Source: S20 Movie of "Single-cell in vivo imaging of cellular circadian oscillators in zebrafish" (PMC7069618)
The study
The authors made a transgenic zebrafish, Tg(nr1d1:VNP), in which the promoter of the clock gene nr1d1 drives a destabilised, nucleus-targeted fluorescent protein (Venus-NLS-PEST). They use it to follow clock gene expression in single cells of living larvae and to test what light exposure does to it.

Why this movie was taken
It is one of four fish (DD fish 2) raised in constant darkness, for comparison with fish raised in light-dark cycles. Green is the reporter; brighter means more reporter protein. The pineal gland was imaged by two-photon microscopy from the dorsal side. Seven panels show the same fish, left to right: 3.5, 4.0, 4.5, 5.0, 5.5, 6.0 and 6.5 days postfertilization (every 12 h). The larva was anaesthetised and embedded for each session, then released. Each panel is a 3D stack; playing the movie appears to step through depth, not time (inferred from "combined image stacks"). Stacks were computationally aligned, which probably explains the tilted black edges. No scale bar or z-step is given.

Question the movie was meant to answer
In a larva raised without light cycles, how does reporter signal in pineal cells compare across the seven time points?

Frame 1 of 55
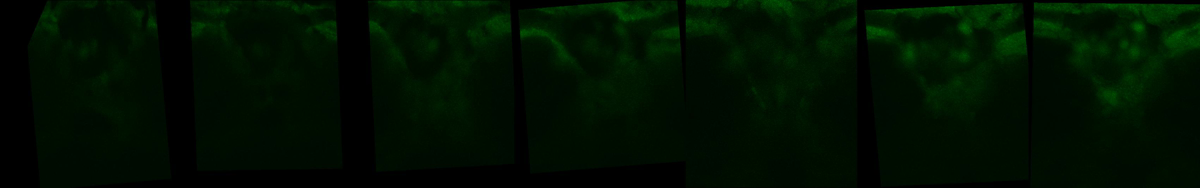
The zebrafish pineal gland is a small, light-sensitive organ on top of the forebrain, and from other work its photoreceptor cells contain their own clocks and drive rhythmic melatonin release. In each clock, CLOCK and BMAL proteins activate genes including *per*, *cry* and *nr1d1*; PER and CRY then repress that activation, closing a loop of about 24 hours. NR1D1 protein feeds back by repressing *bmal1*. Venus-NLS-PEST collects in the nucleus and is degraded quickly, so its brightness roughly follows recent *nr1d1* promoter activity in each cell.

Light normally sets these clocks to a common phase. This larva never had a light cycle, so the experiment asks whether its pineal cells still raise and lower *nr1d1* together, drift apart, or simply gain expression as they mature. Samples 12 hours apart can catch a high-low alternation but not the shape of a rhythm.

At this first depth, reporter is weak at every age. A few rounded, nucleus-sized spots stand out at 6.0 and 6.5 days, while 3.5 to 5.5 days show mostly faint haze. That hints at stronger expression with age, but one plane, probably near the stack's edge, cannot establish it. The diffuse glow along tissue borders may be autofluorescence.

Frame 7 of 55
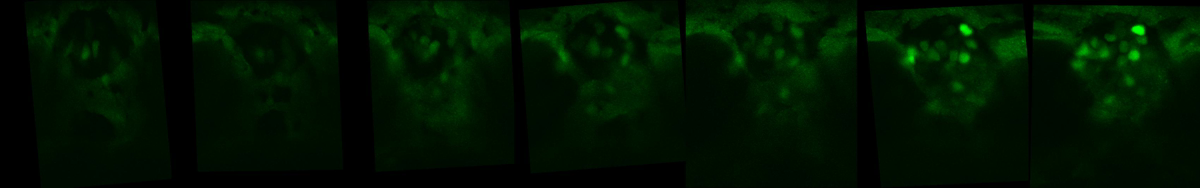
Deeper in the pineal, separate cells now show their own level of *nr1d1* promoter activity, as haze resolves into compact nuclei. The brightening within each panel comes from moving through depth, not from cells switching the gene on.

Between ages, the cells report most strongly at 6.0 and 6.5 days. At 3.5 days only a few nuclei are clear, at 4.0 days almost none, and at 4.5 to 5.5 days several are dim to moderate. So the rise with age seems real at this depth, but it is not steady, and these cells do not show a clean high-low alternation every 12 hours.

Neighbours also differ: one nucleus at the gland's margin far outshines the rest at both 6.0 and 6.5 days, probably the same cell. It reaches the ceiling of the display at both ages, so the two samples cannot be ranked. They show only that its reporter stayed high in both; a swing above that level would be hidden. Unequal maturation, cell type or clock phase could explain the differences between neighbours.

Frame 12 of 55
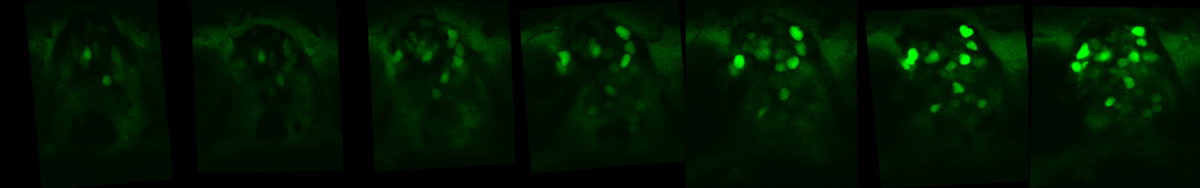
As the planes go deeper, the pineal cells show a clearer rise in *nr1d1* promoter activity with age. Reporter is lowest at 4.0 days, slightly stronger in a few nuclei at 3.5 days, moderate at 4.5 and 5.0, and strong at 5.5 to 6.5. This revises my earlier reading of 5.5 days as dim to moderate: its strongest nuclei simply come into focus deeper, so one shared plane is a poor comparison between ages.

A marginal nucleus in a similar position is prominent from 5.0 through 6.5 days, probably the same cell. That weakens the case for strong 12-hour alternation, though near-saturated display could hide differences at the late ages.

At 5.5 days, marginal cells outshine central neighbours in the same plane, which suggests cell-specific expression. In other zebrafish work, the pineal factor Otx5 supports *nr1d1* expression alongside the clock, so maturation could raise the reporter without synchronized cycling; this is a guess here.

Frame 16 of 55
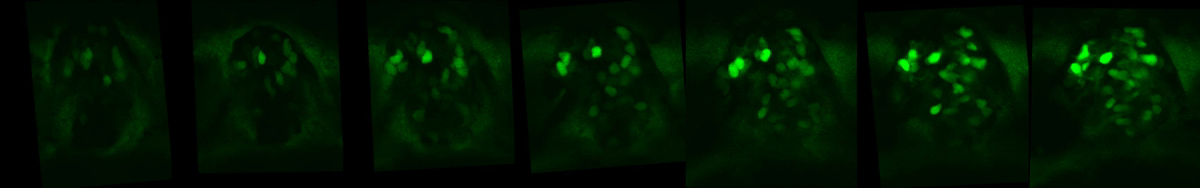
The pineal cells keep large differences in *nr1d1* promoter activity deeper in the gland. At 5.5 days, a second marginal nucleus and a more central one come into focus about as bright as the first, while many nuclei around them stay dim. Position alone therefore does not set reporter level, which weakens my suggestion that marginal cells outshine central ones. Cell type, maturity or clock phase remain possible causes.

The 4.0-day larva now shows several nuclei at least as bright as those at 3.5 days, so my ranking of 4.0 days as lowest probably reflected unequal depth. Reporter at 4.5 and 5.0 days is similar overall, and 5.5 to 6.5 days remain strongest. A nucleus beside the marginal cluster recurs at every age, probably the same cell. It is already fading out of focus here at 3.5 days, is brighter at 4.0, brighter again at 4.5 and 5.0, and near or at the display ceiling from 5.5 on. It climbs without a visible 12-hour fall, as expected of a gradual developmental gain, though clocks running out of phase in different cells could still hide rhythms at the tissue level.

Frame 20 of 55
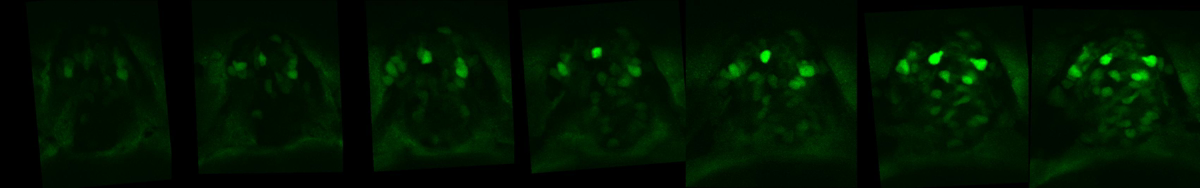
The pineal cells with the highest *nr1d1* promoter activity lie on both sides of the gland, not just one. As the plane deepens, the first marginal cluster fades out of focus and a counterpart at the opposite margin comes into view. Its brightest nucleus is weak at 3.5 days, somewhat stronger at 4.0, moderate at 4.5 and 5.0, stronger at 5.5 and strongest at 6.0 and 6.5. The bright nucleus between the two clusters, probably the same cell, is moderate at 4.0 days and strong in every later sample.

That recurrence suggests a stable set of high-expressing cells, perhaps one cell type or the earliest to mature, whose output rises with age. The opposite cluster is slightly dimmer at 5.0 than at 4.5 days while the nucleus between is brighter, so cells may not change together, though unequal depth could explain so small a difference.

At 5.5 to 6.5 days many interior cells also report, whereas at 3.5 and 4.0 days the interior is nearly silent. Developmental recruitment or strengthening of expression fits this better than a shared 12-hour alternation.

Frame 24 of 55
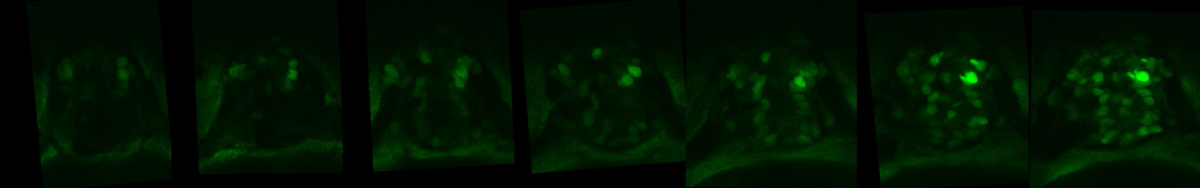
The most active pineal cells at this depth now show shape as well as reporter level. At 6.0 and 6.5 days one cell beside the marginal cluster dominates the gland, and at 6.5 days short, finger-like projections lie against it, pointing toward the midline. A second bright cell at the same margin has a thin projection in the same direction, which stays bright after its cell body fades from focus. Venus probably spills from the nucleus into the cytoplasm when expression is very high. Pineal photoreceptors are known to send outer segments into a central lumen, so these could be parts of such cells, but narrow neighbouring nuclei would look similar and no identity marker separates them.

Many moderate nuclei now line a darker centre at 6.0 and 6.5 days, perhaps cells arranged around that lumen. Similar positions hold dimmer nuclei at 4.5 to 5.5 days and almost no signal at 3.5 and 4.0, so the gain with age extends beyond the few brightest cells. The two latest ages look alike here, giving no sign of a strong shared 12-hour swing, though the dominant cell is at the display ceiling in both. The earlier bright nucleus between the clusters dims only because the plane has passed it.

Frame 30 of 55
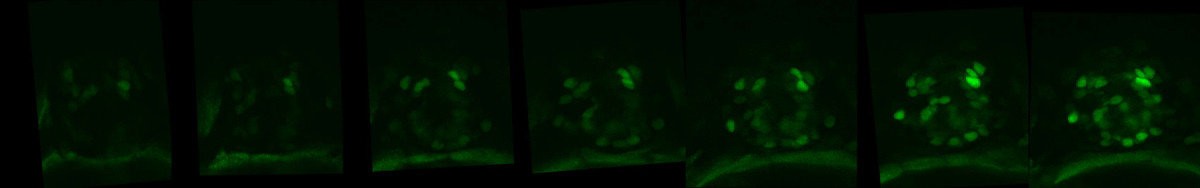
The pineal cells at this depth form a ring, and their *nr1d1* promoter activity rises with age around most of it. At 6.0 and 6.5 days, nuclei enclose a darker, hazy centre, and those along one edge sharpen into a regular row. The same row is dimmer at 4.5 to 5.5 days and nearly silent at 3.5 and 4.0. This supports my guess of cells arranged around a lumen, though blurred nuclei from other depths may fill the middle.

The two high-expressing clusters face each other across the gland from 4.5 days onward, with weak counterparts earlier, so their rank persists while output grows. A lateral nucleus is dim at 5.0 days and brighter in each sample from 5.5 to 6.5, below the display ceiling, again without 12-hour alternation.

One of the projections beside the dominant cell at 6.5 days now resolves as a separate elongated neighbour, which weakens the outer-segment idea; a thinner, detached one fades without becoming a nucleus. A moderately reporting interior cell has a tapering tail, so some Venus probably lies outside nuclei.

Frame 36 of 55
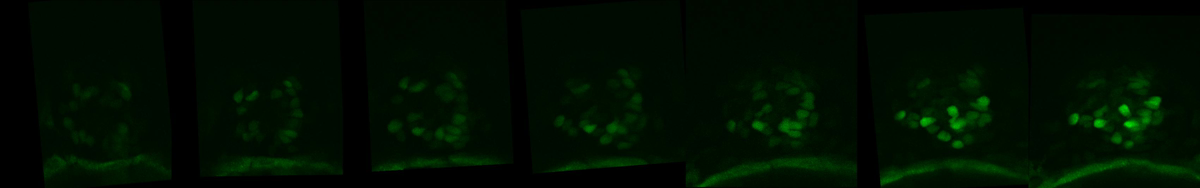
The deeper pineal cells at 6.0 and 6.5 days close in beneath the dark centre, like the floor of a cup. The haze there resolves into separate nuclei with strong *nr1d1* promoter activity, two of them among the brightest in this plane, while the high-expressing clusters above pass out of focus. The lumen, if that is what the gap is, probably ends near this depth at those ages.

At 3.5 to 4.5 days the cells still ring an open centre, as the older gland did in shallower planes, so the younger stacks may sit higher relative to the gland, or the gland may have changed shape as it grew. I called this ring nearly silent at 3.5 and 4.0 days, but that was partly depth: its cells do report, dimly at 3.5 and more strongly at 4.0.

Even so, the younger ring stays weaker than its older counterpart, supporting a gain with age. The central nuclei match closely between 6.0 and 6.5 days, again without obvious 12-hour alternation.

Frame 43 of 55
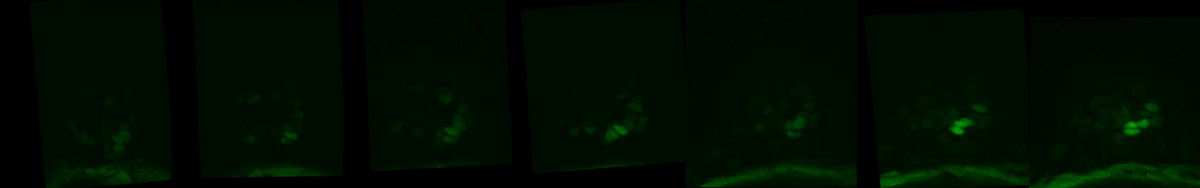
The pineal's deepest brightly reporting cells form a small off-centre group. As the plane moves through the floor of the gland, most other cells drop out of focus, which says nothing about their clocks. At 6.0 and 6.5 days, *nr1d1* promoter activity stays high in two flattened, tightly apposed nuclei, with a third beside them and a dimmer one farther out. The lopsidedness could reflect a tilted gland or a real asymmetry; no marker distinguishes these.

Similar closely packed nuclei occupy that side at every age, already at 3.5 days, and at the younger ages they continue into the ring, so the group is probably a lasting part of the gland. It gains expression with age. Compared where each is brightest in these planes, the group roughly doubles from 3.5 to 4.0 days, changes little to 4.5, rises modestly to 5.0 and 5.5, nearly doubles again at 6.0 and is slightly higher at 6.5.

The 5.5-day group ends dimmer than the 5.0-day group only because it comes into focus a few planes earlier; at their best planes the two are about equal. This gives no evidence of a clock-driven dip, and no regular 12-hour alternation appears.

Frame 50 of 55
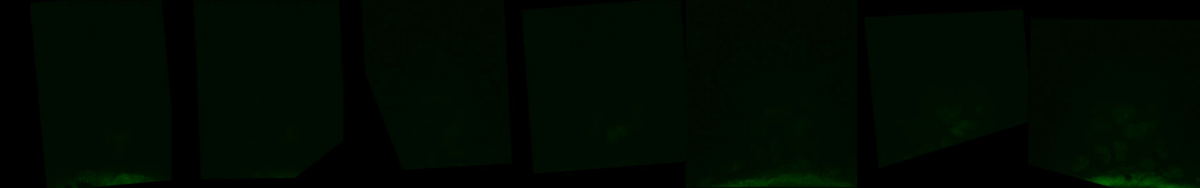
The plane now leaves the pineal through its floor, so the fading of its bright cells at every age marks the gland's lower limit, not cells shutting off *nr1d1*. The tightly apposed pair at 6.0 days dims gradually in place after the third nucleus beside it, as expected for the out-of-focus tail of very bright nuclei. A faint counterpart at 5.0 days also persists, while the 3.5-, 4.0- and 4.5-day groups almost vanish.

The 6.0- and 6.5-day pairs, so alike at their brightest, diverge here: the 6.5-day pair fades sooner. A small depth offset is enough to produce that.

Beyond the pair, a looser scatter of dim, larger profiles appears, clearest at 6.5 days, fainter at 6.0 and 5.5. Several of the outer ones brighten slightly as the plane deepens while the pineal nuclei fade, so they are cells coming into their own focus, not blur from above. They are probably brain cells beneath the gland or cells around its base, with weak *nr1d1* promoter activity or faint autofluorescence; no marker tells these apart. Either way, high reporter is mainly a pineal property at these depths.

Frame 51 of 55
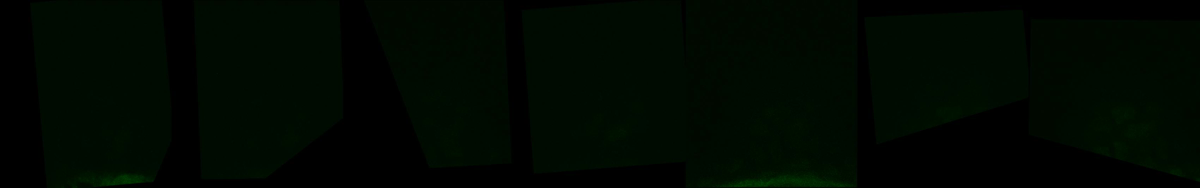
The pineal cells give no new evidence of changing *nr1d1* promoter activity in this step, because much of the loss comes from the edge of the imaged volume. At 6.0 days the aligned stack's boundary has moved across the tightly apposed pair, so those cells are now mostly unsampled rather than silent. At 6.5 days the same boundary removes the outermost dim profiles.

The 6.5-day profiles still inside the volume keep their positions and spacing while fading slightly. Those nearest the pair may be mostly blur from the bright nuclei above, whereas the outer ones, which had come into their own focus, are better explained as weakly signalling cells near or under the gland. The 5.0-day counterpart of the pair also lingers faintly, while 3.5 to 4.5 days show almost no cellular signal.

The tilted cut also suggests that aligned stacks end at different tissue depths, so brightness in these last planes should not be used to compare ages or judge a 12-hour rhythm.

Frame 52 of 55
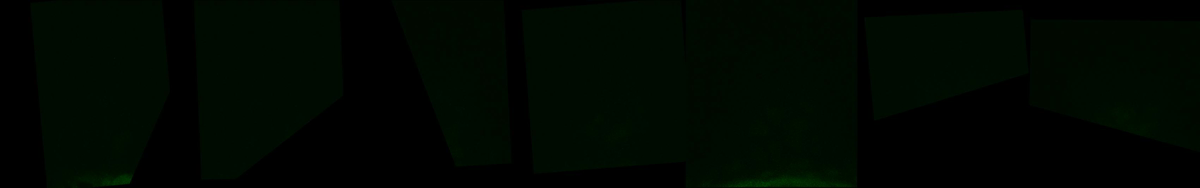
The deepest reporting cells still give no evidence of a change in *nr1d1* promoter activity. At 6.5 days, the volume's edge has cut off the lower profiles, while those above keep their positions but fade and lose definition. Fading in place fits residual light from cells already passed. At 6.0 days the whole group now lies outside the volume, and at 4.0 and 4.5 days the cut has reached the gland as well, so these cells are unsampled, not silent.

Very faint, cell-sized profiles also persist at 5.0 and 5.5 days, with a trace at 3.5. The 5.0-day signal lies where the pair was, so it is probably the pair's fading tail, while the 5.5-day profiles form a looser scatter like the one at 6.5. A weakly signalling group beneath the gland may therefore recur across ages, but signal this close to background cannot rank them. The brighter strip along the tissue edge at 3.5 and 5.5 days has no nuclear shape and is probably autofluorescence.

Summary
In a pineal clock cell, CLOCK and BMAL activate *nr1d1*, PER and CRY later repress that activation, and light normally aligns these cycles between cells. Unstable nuclear Venus follows recent *nr1d1* promoter activity. Within each panel, brightening and fading come from stepping through the gland; only comparisons between panels show change over time.

Without light cycles, the pineal still raised its reporter. Taking each nucleus at its sharpest plane, the 30 brightest stood about 36 display units above their surroundings at 3.5 days, about 60 at 4.5 to 5.0, 83 at 5.5 and 117 at 6.0 and 6.5. Cells in matching positions kept roughly the same rank, so output grows on a stable pattern. Maturation is the likeliest cause: in other zebrafish work, *per3* messenger is also much lower on day 3 than on day 8 (PMC546037). General tissue glow rises too between 3.5 and 4.5 days, so part of the early gain may be optical. It then stays nearly flat at mid depth while the nuclei double. In every stack the deepest planes leave the gland, so fading there is not clock repression.

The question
Reporter is weakest at 3.5 to 4.0 days, intermediate at 4.5 to 5.5 and strongest at 6.0 to 6.5. Frames 16 and 30 show this best. No shared high-low alternation every 12 hours appears. Cells matched between successive samples changed by median factors of about 0.9, 1.25, 1.2, 1.3, 1.4 and 1.0. The same measure in a light-dark larva of this study alternated: it fell to about 0.75 at 4.5 and again at 6.0 days and rose after each fall. Another dark-raised larva rose or stayed level, as here. The weaker deep group at 5.5 days in frame 43 is a depth effect.

The movie therefore shows growth without a shared daily swing, but does not prove absent clocks. In embryos raised in darkness, single cells can cycle out of step (PMC4009245), which would look like this at 12-hour sampling. The brightest nuclei reach the display ceiling from 5.5 days, hiding swings in those cells. One light-dark larva is a thin comparison, and the published file labelled DD fish 1 is identical to this movie, so it is not a replicate. Frames 1 and 50 to 52 should not be used for ranking.

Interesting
First, a few cells, including clusters on opposite margins, outshine their neighbours at most ages (frames 16 and 30). They may be one photoreceptor type or the earliest to mature. Otx5, a known pineal factor, is expressed in all pineal cells (PMC3031267), so its presence alone would not explain them. I am fairly confident of the pattern, less of individual identities. Tracking nuclei in 3D, then staining for the different opsins, would test this.

Second, cells surround a dark centre that closes deeper, like a cup (frames 30 and 36). It could be the pineal lumen, or an area of non-reporting cells. I am moderately confident of the arrangement, not of the lumen. Membrane and outer-segment markers would distinguish these.

Third, a tightly packed off-centre group lies deep at every age (frame 43). It is probably pineal, because it continues into the ring at younger ages, whereas the parapineal separates physically from the pineal and settles to its left (PMC9780773). The parapineal is not excluded, as left and right are not labelled. A parapineal marker would test it. Dimmer profiles beneath and around it at 5.5 to 6.5 days come into their own focus and are probably cells outside the gland.

